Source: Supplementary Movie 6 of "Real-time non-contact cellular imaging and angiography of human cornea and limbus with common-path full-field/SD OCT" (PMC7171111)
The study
The authors build a non-contact microscope that joins two forms of optical coherence tomography. SD-OCT measures the axial position of the cornea, and a motor moves the reference arm of the full-field OCT (FFOCT) so that its imaging plane and focus should coincide as the eye moves.

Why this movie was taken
It is a test of this real-time defocus correction on the central cornea of a healthy volunteer, without dye or anaesthetic. Grey levels show back-scattered or reflected light. Top left: SD-OCT cross-section, with depth running vertically; its bright lines are reflection and interference peaks, including ones from the instrument. Top middle: FFOCT en face view, 1.25 x 1.25 mm, displayed at 10 frames per second. Top right: a white bar giving the imaging depth in the cornea (µm). Below: measured (red) and target (green) reference positions, then absolute error (yellow), in µm against seconds, up to about 38 s. Blue scale bars are unlabelled, probably 400 µm as in the figures.

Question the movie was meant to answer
How closely does the reference arm follow its target in a living eye, and what can be seen in the en face view at each depth?

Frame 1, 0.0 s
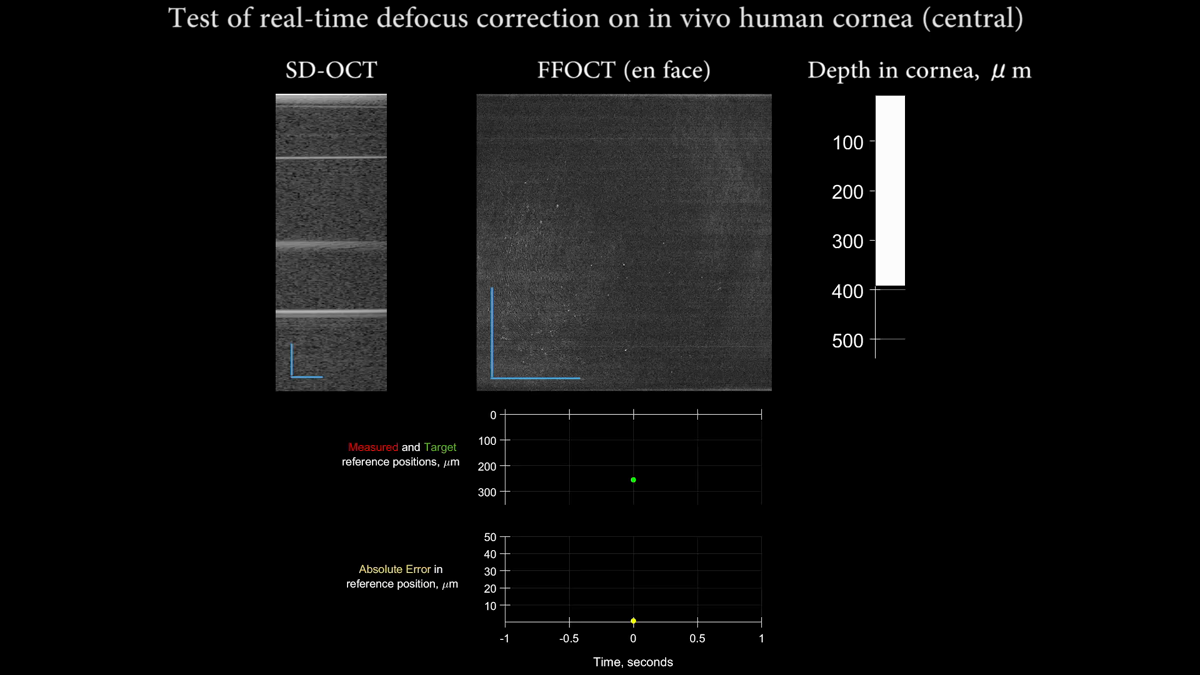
The living central cornea is a transparent, avascular window: a surface epithelium with sub-basal nerves beneath it, Bowman's layer, a thick collagen stroma populated by keratocytes, then Descemet's membrane and a single-layered endothelium. It is known from other work that regularly spaced collagen fibrils keep stromal scattering low, and that the endothelium pumps out fluid to preserve that spacing. Contrast here is back-scatter alone, so clear matrix should look dark and cell bodies, nerves or interfaces brighter. A living eye also shifts axially with pulse, breathing and fixation movements, and the test asks whether the reference arm can follow its target closely enough to keep focus and imaging plane together.

At the start, the plane lies about 390 µm deep, which in a typical central cornea would be posterior stroma. The tissue scatters weakly, as clear stroma should, with sparse bright points concentrated in one part of the field. These may be parts of keratocytes or other small stromal scatterers, but no cell outlines or nerves can be resolved to settle it. The reference target is near 255 µm with error close to zero, though a single time point says nothing yet about tracking. The SD-OCT lines include instrument peaks, so I would not assign them to corneal layers.

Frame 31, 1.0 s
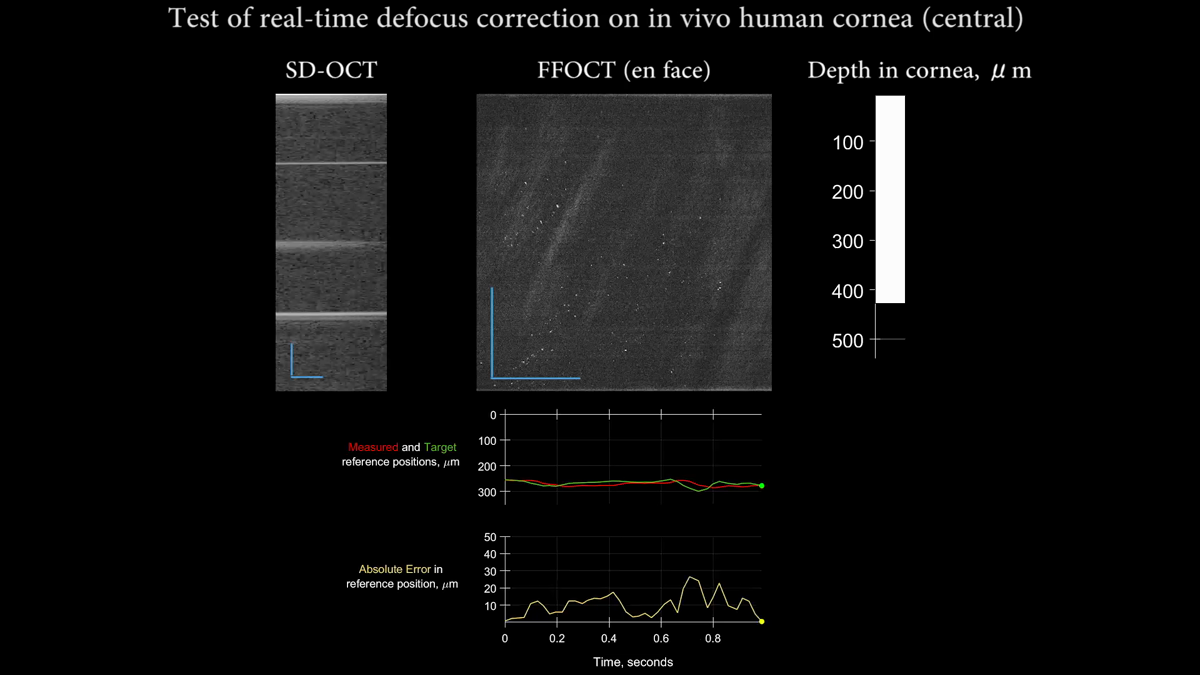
Eye movement carries the cornea through the optical plane faster than any cell could remodel, so these changes reflect sampling depth and signal strength. Between about 0.3 and 0.8 s the stroma returns short, irregular, locally branching profiles, then the field empties again. These are probably keratocyte bodies and processes. Their sudden brightness at about 0.8 s, near 445 µm, cannot be cellular activation; better alignment of focus and imaging plane or motion-induced phase change could produce it, and curved fringes at about 0.5 s show that interference contributes. Signal does not follow labelled depth steadily.

The measured position trails the target by about a tenth of a second, with error mostly under 20 µm but peaking near 27 µm as the target shifts quickly around 0.7 s. I now doubt the earlier bright points were cells: several reappear at the same field positions despite the movement, suggesting a fixed instrumental source. The oblique bands could be stromal striae or residual fringes.

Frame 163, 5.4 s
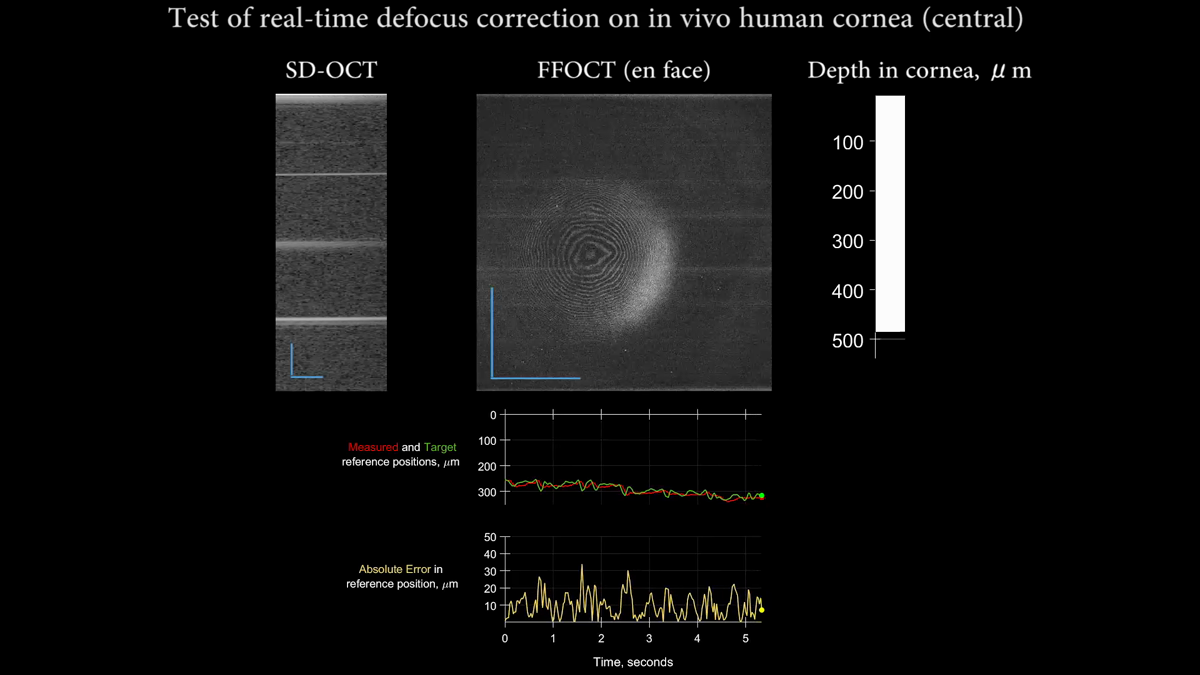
The eye's axial motion takes the plane from posterior stroma out through the curved back of the cornea, and then repeatedly across it. Branching profiles from 1.2 to 1.9 s, near 400–450 µm, strengthen the keratocyte reading. A strong reflector then appears as a ring about 0.42 mm in radius at 2.0 s and closes to a fringed disc by 2.4 s; at 2.6 s stromal cells lie around it. It reopens by 2.9 s and narrows and widens three more times by 4.0 s, between about 0.32 and 0.60 mm. A dome with the usual posterior corneal radius (about 6.5 mm) would need only some 20 µm of axial movement for each swing. The reflector is therefore probably the endothelium–aqueous interface; no endothelial mosaic is resolved. The dark interior, and the nearly empty field around 500 µm from 4.1 to 5.1 s, fit cell-free aqueous.

At 5.2 s a bright ring returns and closes to a dimmer fringed disc by 5.4 s. Rings of about 0.40 mm carry labels of 420 µm at 2.1 s and 505 µm at 5.2 s, so labelled depth is not exact. The reference follows a drift of about 50 µm, with error usually under 25 µm and brief peaks near 34 µm.

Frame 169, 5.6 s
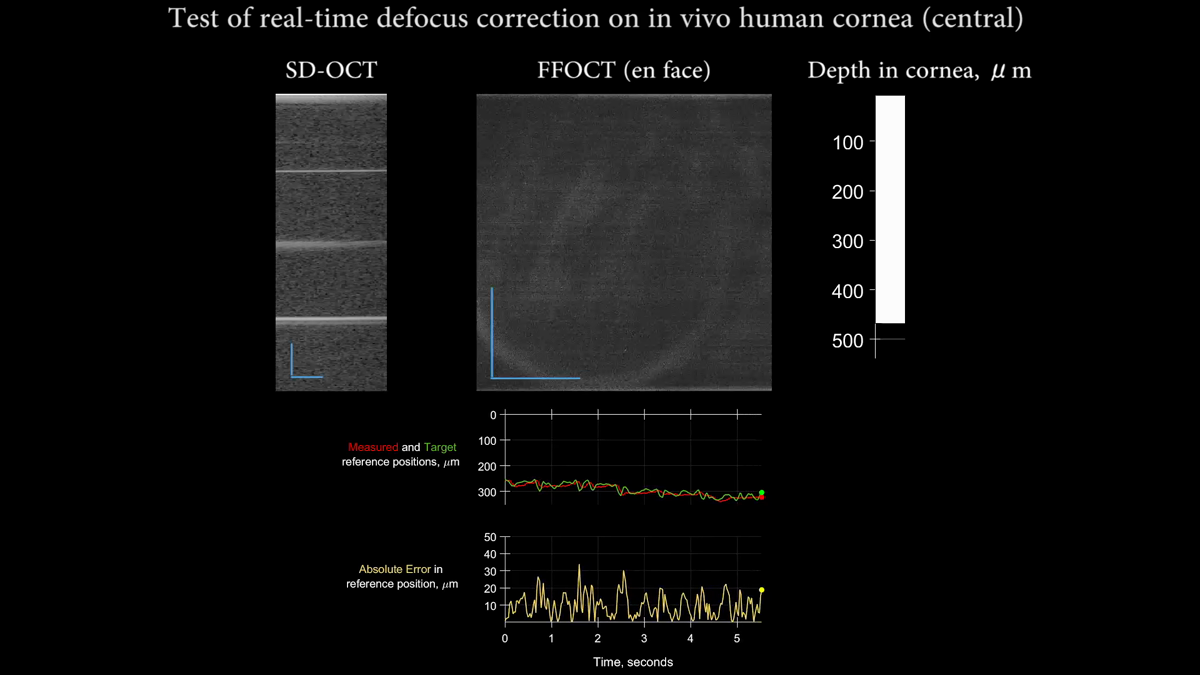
The eye's axial motion carries the back of the cornea through the plane within about 0.2 s. The fringed disc first brightens sharply, probably a near-specular reflection from the curved endothelium–aqueous boundary, and irregular stromal profiles, probably keratocytes, appear beside it. Disc and cells seen together place the apex of this boundary right at the plane, with stroma around it. The fringes contour a smooth interface and mask any endothelial mosaic.

By 5.6 s the disc and cells are gone and a faint, broad ring of roughly 0.55 mm radius remains, which suggests that the plane now cuts the dome some 20 µm behind its apex. Yet labelled depth falls from about 490 to 470 µm, the opposite direction, so label and image are probably out of step. Because stromal cells have now appeared at a label near 510 µm, the earlier empty field at that label cannot be called aqueous from depth alone. Error rises from about 5 to 19 µm as the reference lags, which may help dim the ring.

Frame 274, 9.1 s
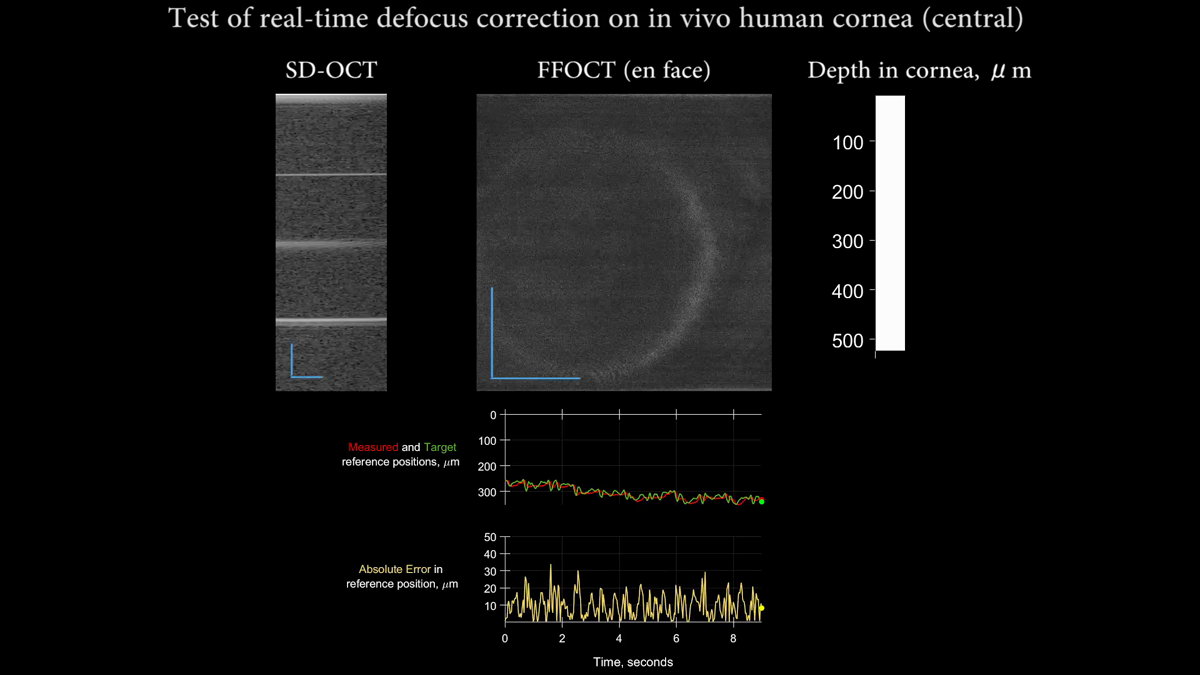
The cornea's axial motion keeps the plane at or behind its back surface, where only a thin shell of tissue can scatter before cell-free aqueous begins. At 6.8 s the endothelium–aqueous boundary crosses the field as an arc that fits a circle of about 0.75 mm radius; it returns at 7.2 s at much the same size and closes to about 0.5 mm by 7.5 s, then reappears as a ring of about 0.5 mm by 9.1 s. On the same dome, those radii put the plane roughly 43 and 20 µm behind the apex. Labelled depth does not follow consistently: the 0.75 mm arc at 6.8 s carries about 495 µm, the smaller ring at 9.1 s about 510–520 µm, the wrong way.

Between these crossings the field is nearly empty, even at 7.4 and 8.6 s, when error is close to zero. Poor tracking therefore cannot explain all of the darkness: aqueous is likely, with the ring outside the field, although motion washout remains possible. Error otherwise stays mostly under 25 µm, peaking near 29 µm.

No keratocytes or endothelial mosaic appear; points recurring at fixed field positions strengthen the instrumental reading.

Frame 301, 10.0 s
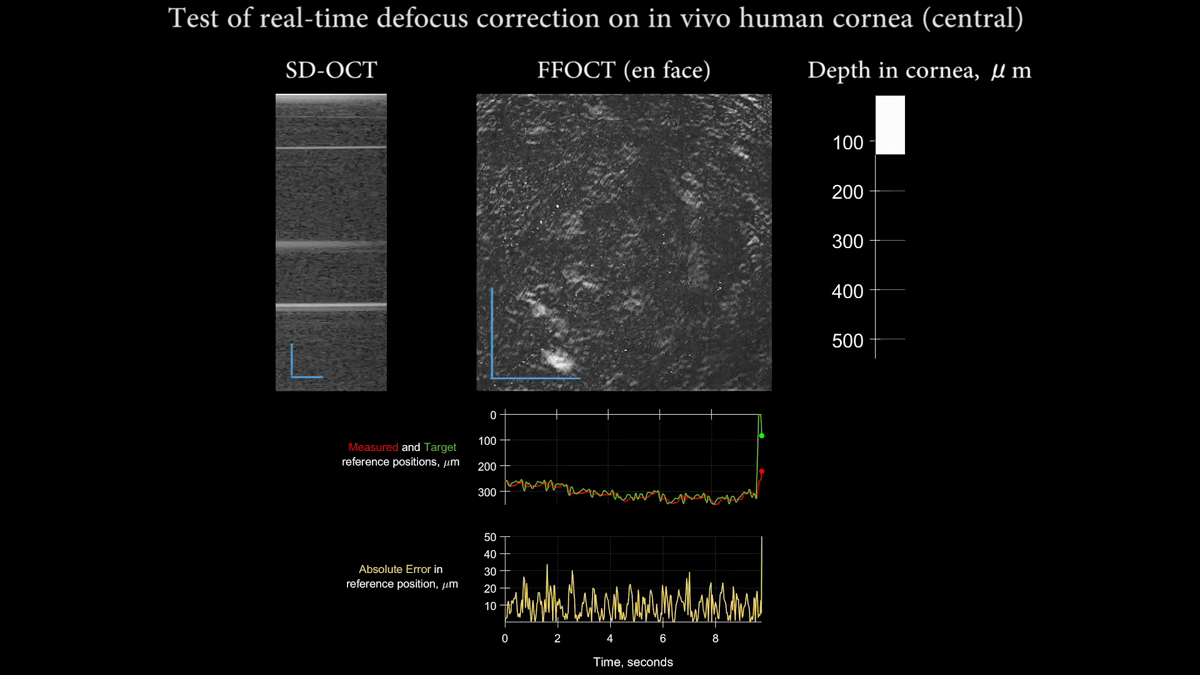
A blink probably interrupts the steady viewing of the cornea's back surface. At 9.2 s the endothelium–aqueous boundary is a saturated ring near 0.39 mm in radius with stromal scatterers outside it; by 9.4 s it is wider, roughly 0.6 mm. By 9.7 s broad patches fill the field, and at 9.9 s a saturated, vertically streaked web of dark contours. This is too abrupt for remodelling; specular reflection from the tear film would fit, though no lid or lash is identifiable and a jerk of the eye or head could do the same. In other work the globe retracts by about 0.4–1.2 mm in a blink (PMC8751851), which would carry the corneal front toward the focal plane, the direction seen here.

By 10.0 s labelled depth has fallen to about 125 µm, and scattered short profiles and brighter clumps replace the boundary. These could be anterior stromal keratocytes or surface relief; no nuclei are resolved and curved fringes remain at one edge. The target has leapt to near zero, then about 85 µm, while the arm reaches only about 220 µm. With error near 140 µm, the depth assignment is uncertain: this jump outruns the correction.

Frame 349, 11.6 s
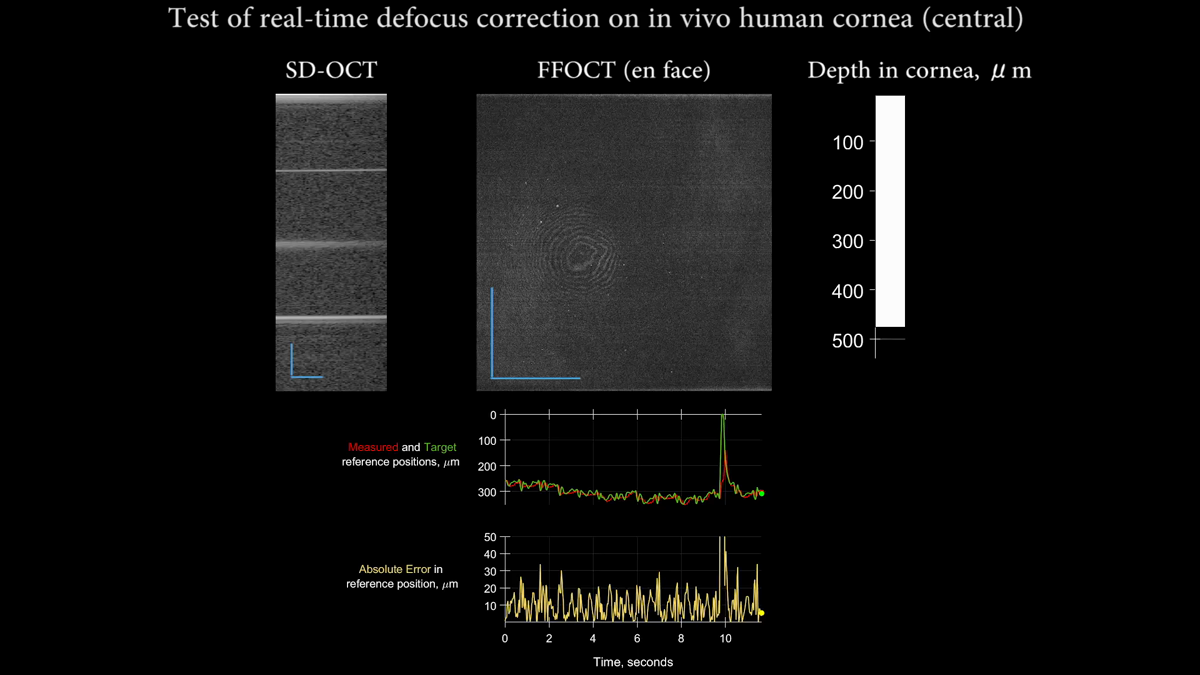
The cornea has returned to near its earlier axial position, so the plane again samples posterior stroma and then the endothelium–aqueous boundary. At 10.3 s, near 410 µm, branching profiles, probably keratocyte bodies and processes, fill a rounded patch, as when a flat plane cuts curved tissue. By 10.6 s they give way to the fringed apex of the boundary, then to rings of about 0.59 mm and 0.50 mm radius at 10.8 and 11.1 s (roughly 27 and 19 µm behind the apex). The field empties, and the apex disc returns at 11.6 s. Disc and rings share nearly the same centre, so relative motion is mostly axial, as for one dome.

The target recovers from its leap within about 0.4 s and error falls to a few micrometres by 10.3 s, a brief excursion that fits a blink without proving it. Ring and disc both carry labels near 475 µm with error near 5 µm, so small arm error does not guarantee exact tissue depth.

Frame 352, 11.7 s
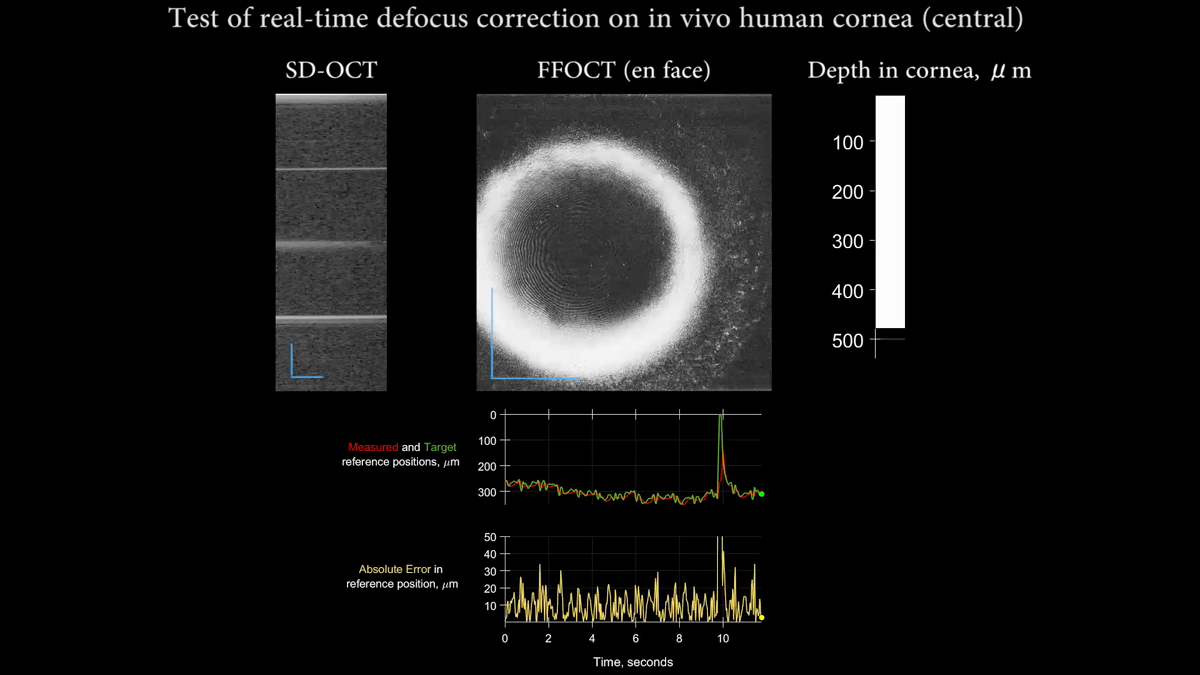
The optical plane now cuts the back of the cornea cleanly: aqueous humour at the centre, the endothelium–aqueous boundary as a brilliant ring, and corneal tissue outside it. Within about 0.1 s the apex disc has become a ring of roughly 0.43 mm mid-radius, about 14 µm behind the apex on the dome used earlier. Outside the ring, small irregular scatterers appear, mostly on one side. At 0.65 mm from centre, the plane would lie some 18 µm anterior to the boundary, probably past Descemet's membrane in posterior stroma, so these could be keratocytes, though none shows a clear outline.

The interior is dark, as cell-free aqueous should be. Its fringes probably come from the boundary, and its bright points match earlier field positions, so they are instrumental.

Labelled depth hardly changes (475 to 478 µm) and error is about 5 then 3 µm, so the sudden brightness probably reflects motion-dependent interference phase. The saturated ring hides any endothelial mosaic.

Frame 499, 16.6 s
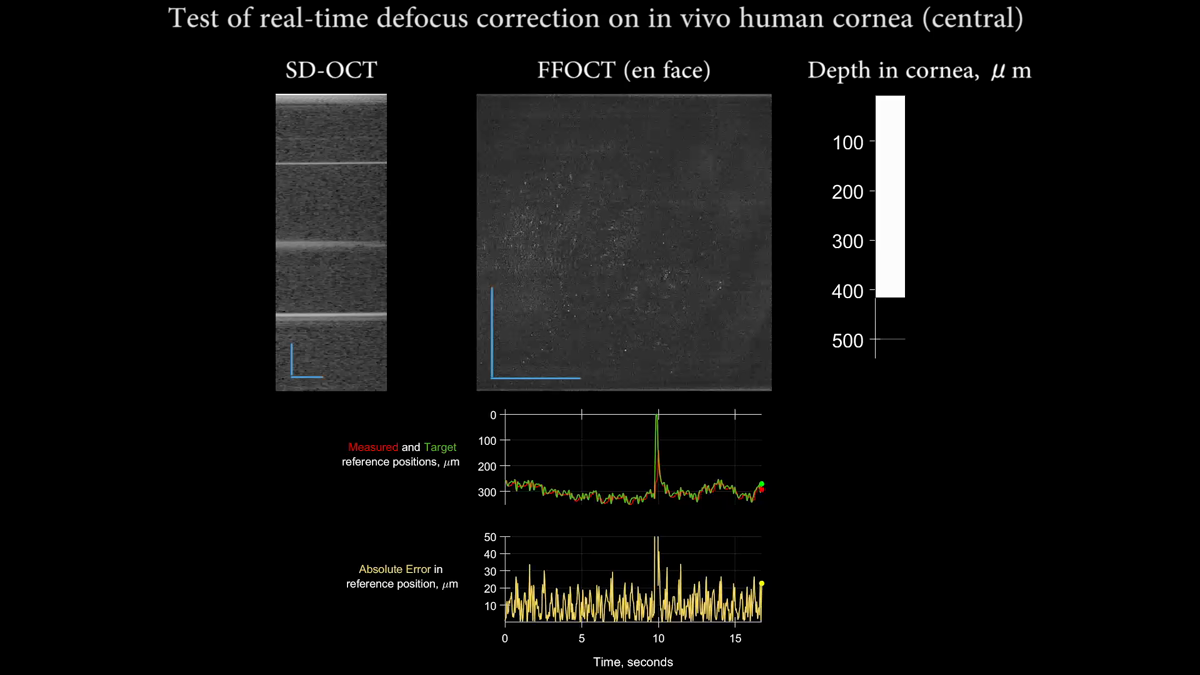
The eye moves back and forth along its axis, so the plane crosses the corneal back surface several times and ends in posterior stroma. The endothelium–aqueous boundary shrinks from a ring to a saturated disc by 11.9 s, then opens again and fades as a faint, wide ring near 12.5 s. At 12.9 and 13.3 s dense, short, irregular profiles fill a rounded patch; they are probably keratocytes just in front of the dome's apex, as no regular endothelial mosaic is resolved. The apex itself flashes at 13.4 s as a saturated disc. From 13.5 to 14.8 s dense, partly branching keratocyte-like networks come and go near 390–445 µm, before the boundary returns as a 0.34 mm ring at 14.9 s and a 0.55 mm ring at 15.4 s. After an empty spell its fringed apex appears at 16.3 s with stromal cells beside it.

Near 410–420 µm at 14.1 s, however, the field is almost empty with error near 2–3 µm, whereas now, near 415 µm, faint scatterers, probably keratocytes, appear despite error near 23 µm. Clear matrix or motion washout can therefore darken tissue even with good tracking, which weakens my earlier use of low error to favour aqueous. The arm lags again as the target moves quickly toward 270 µm.

